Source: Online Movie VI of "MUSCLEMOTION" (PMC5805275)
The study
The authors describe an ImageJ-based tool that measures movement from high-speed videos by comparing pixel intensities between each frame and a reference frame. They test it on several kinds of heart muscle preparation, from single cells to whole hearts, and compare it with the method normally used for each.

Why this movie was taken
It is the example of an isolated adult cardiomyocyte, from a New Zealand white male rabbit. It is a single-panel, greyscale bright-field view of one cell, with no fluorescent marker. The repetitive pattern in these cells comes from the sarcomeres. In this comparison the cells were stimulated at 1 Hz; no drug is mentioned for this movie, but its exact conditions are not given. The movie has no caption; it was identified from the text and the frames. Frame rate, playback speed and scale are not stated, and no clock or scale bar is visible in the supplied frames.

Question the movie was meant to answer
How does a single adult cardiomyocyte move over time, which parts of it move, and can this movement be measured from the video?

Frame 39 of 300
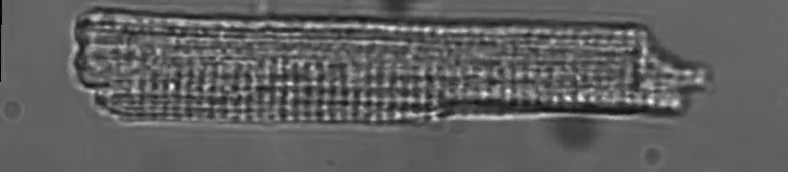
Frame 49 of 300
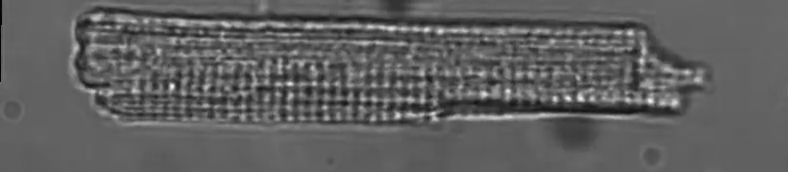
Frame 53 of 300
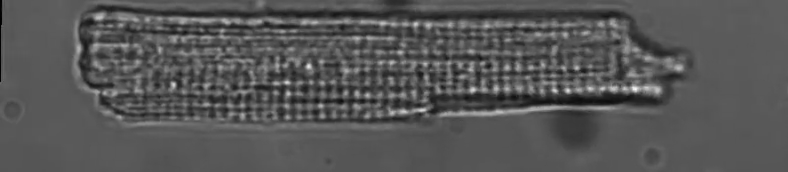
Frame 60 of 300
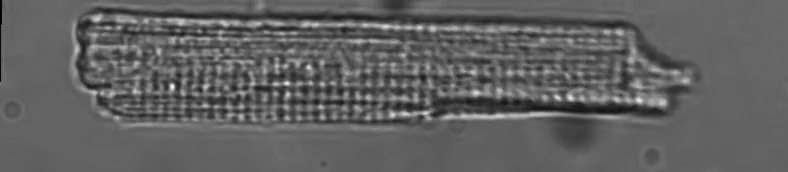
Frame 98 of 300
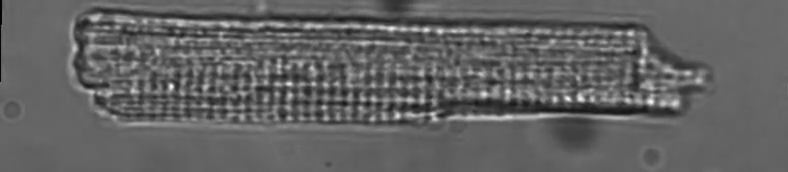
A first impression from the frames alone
A small second shortening follows each fast relaxation, at a fixed phase and nearly fixed size. Seen: after springing back, the cell shortens again to about 0.5% below full length around 25 frames after onset, then recovers slowly. It does so in every complete cycle and is little affected by beat strength. Striation spacing follows it. Established: inertia is negligible for a cell in fluid, so this is not a ballistic overshoot. Inference: it needs two opposing internal processes with different speeds, such as titin recoil against a slow viscoelastic element, or weak renewed cross-bridge activity.

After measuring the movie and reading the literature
Heart cell gives a tiny second squeeze
In one rabbit heart cell, after each of six filmed beats the cell springs almost back to full length, then shortens again very slightly and widens to match; why it does so was not tested.

The cause of this event was not tested: that needs calcium imaging and a myosin inhibitor. What follows separates what was seen, in one cell, from what is inferred.

A rabbit ventricular cell paced at 1 Hz should shorten, relax and wait. In 6 of 6 cycles this one springs back to within about 1.8 px (0.3%) of full length, then shortens again to about 2.9 px (0.5%) before slowly recovering. The rebound comes 16-17 frames and the dip 23-25 frames after onset.

It looks like a real change of cell shape. In 5 of 5 analysed beats striation spacing falls further between rebound and dip (-0.22 +/- 0.05%) and the cell widens (+0.135 +/- 0.042 px), close to the twitch's width-to-length ratio. Both ends move inward, and all thirds of the cell dip together, so no wave is seen.

Several measurements are weaker or go the other way. Striations in the right third alone and width on the right are noisy. Contrast at the left end falls by 1.2 +/- 0.5%, so a small focus change remains possible. The dip lacks the sideways swing of the twitch, and its stationary point is elsewhere, so it is not a small twitch. The first reader's fixed size is wrong: depth follows beat strength (r=0.91, n=6), though the step alone does not significantly (r=0.63, p=0.18).

The first reader suggested titin recoil against a slow element. Two linear viscoelastic elements driven by a force with one peak could not produce it; nonlinear ones were not tried. I therefore favour weak renewed active force (about 65%), from a small late calcium event or from delayed cross-bridge force after fast relengthening. The movie cannot choose.

The paper does not discuss it. It reports after-contractions in these cells only above 3 nM isoprenaline, the nearest known result. Figure 2E has an unmarked late bump of about the right size but at an earlier phase. Online Figures V and VI were not supplied, and g001, g002, g006 and g007 were not opened. None of five other movies shows it, but none is an adult cell, so repetition is untested.

Late calcium release in rabbit cells, force redevelopment after stretch and stretch activation are known. What is left as new is a tiny, phase-locked re-shortening in every beat of a single cell under unstated conditions: a modest new case of a known kind.

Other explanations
1. Passive titin recoil against a slow element (15%). For: inertia is negligible (established knowledge), and late recovery is slow. Against: the linear test above. Nonlinear forms are open.
2. Out-of-plane tilt or focus change (8%). For: left fine contrast falls by 1.2 +/- 0.5%, swing is missing, and right-end width is weak. Against: width rises on the left-middle in 5 of 5 beats, and contrast at the right end is unchanged (-0.1 +/- 0.9%).
3. Compression, flicker or drift (3%). Against: same phase in 6 of 6 cycles, left debris near-still, opposite motion of the two ends, brightness-normalised tracking.
4. Calcium wave from one end (4%). Against: all thirds dip at frame 24. At ~114 um/s crossing would take about a second, if the cell is ~100 um long (inference from ~53 striations at an assumed 1.9 um).
5. Stimulus or bath flow acting mechanically (5%). For: fixed phase. Against: strain inside the cell with matching widening. Pulse timing is not shown, so not tested.

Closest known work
Nearest: PMC5805275 (source, passages read): after-contractions in the same preparation at >3 nM isoprenaline. Same: extra shortening in diastole. Left as new: a tiny one in every beat of one cell, no drug stated, pacing undisturbed, measured in length, striations and width.
PMC5796647 (passages read): late calcium sparks and ripples on the falling calcium transient in rabbit cells. Differs: 22 C, 0.5 Hz, movement blocked, local events.
PMC9510985 (passages read): rat papillary muscle lengthened during relaxation, and force redevelopment after stretch at submaximal calcium. Differs: imposed stretch, no free shortening.
PMC9498833 (passages read): stretch-activation model; weak re-activation on lengthening at low calcium in simulation. Differs: no intact cell.
PMC11773631 (passages read): unloaded rabbit shortening 4.9%, time to peak 167 ms; here 5.3% and 7-8 frames (140-160 ms if 50 frames = 1 s). No such dip in the passages read.
PMC10799933 (passages read): MUSCLEMOTION on mouse cells; no second shortening in those passages.

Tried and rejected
- Debris, drift and flicker as causes: rejected.
- Tilt or focus: made unlikely by width, but left contrast falls slightly.
- Propagating wave: no delay between thirds.
- Linear passive recoil with single-peaked force: cannot produce it.
- Beat-strength independence: rejected for dip depth; unresolved for the step alone.
- A small copy of the twitch: rejected, swing missing and stationary point moved.
- PCA of the other movies was insensitive even to the main movie's dip; replaced by the reference difference, which detects it (a check ran out of memory).
- Reproducing Fig. 2E with a 10-sigma blur failed because of flicker.
- Searches returned no paper showing this exact feature; they cover titles and abstracts only. A check was refused.

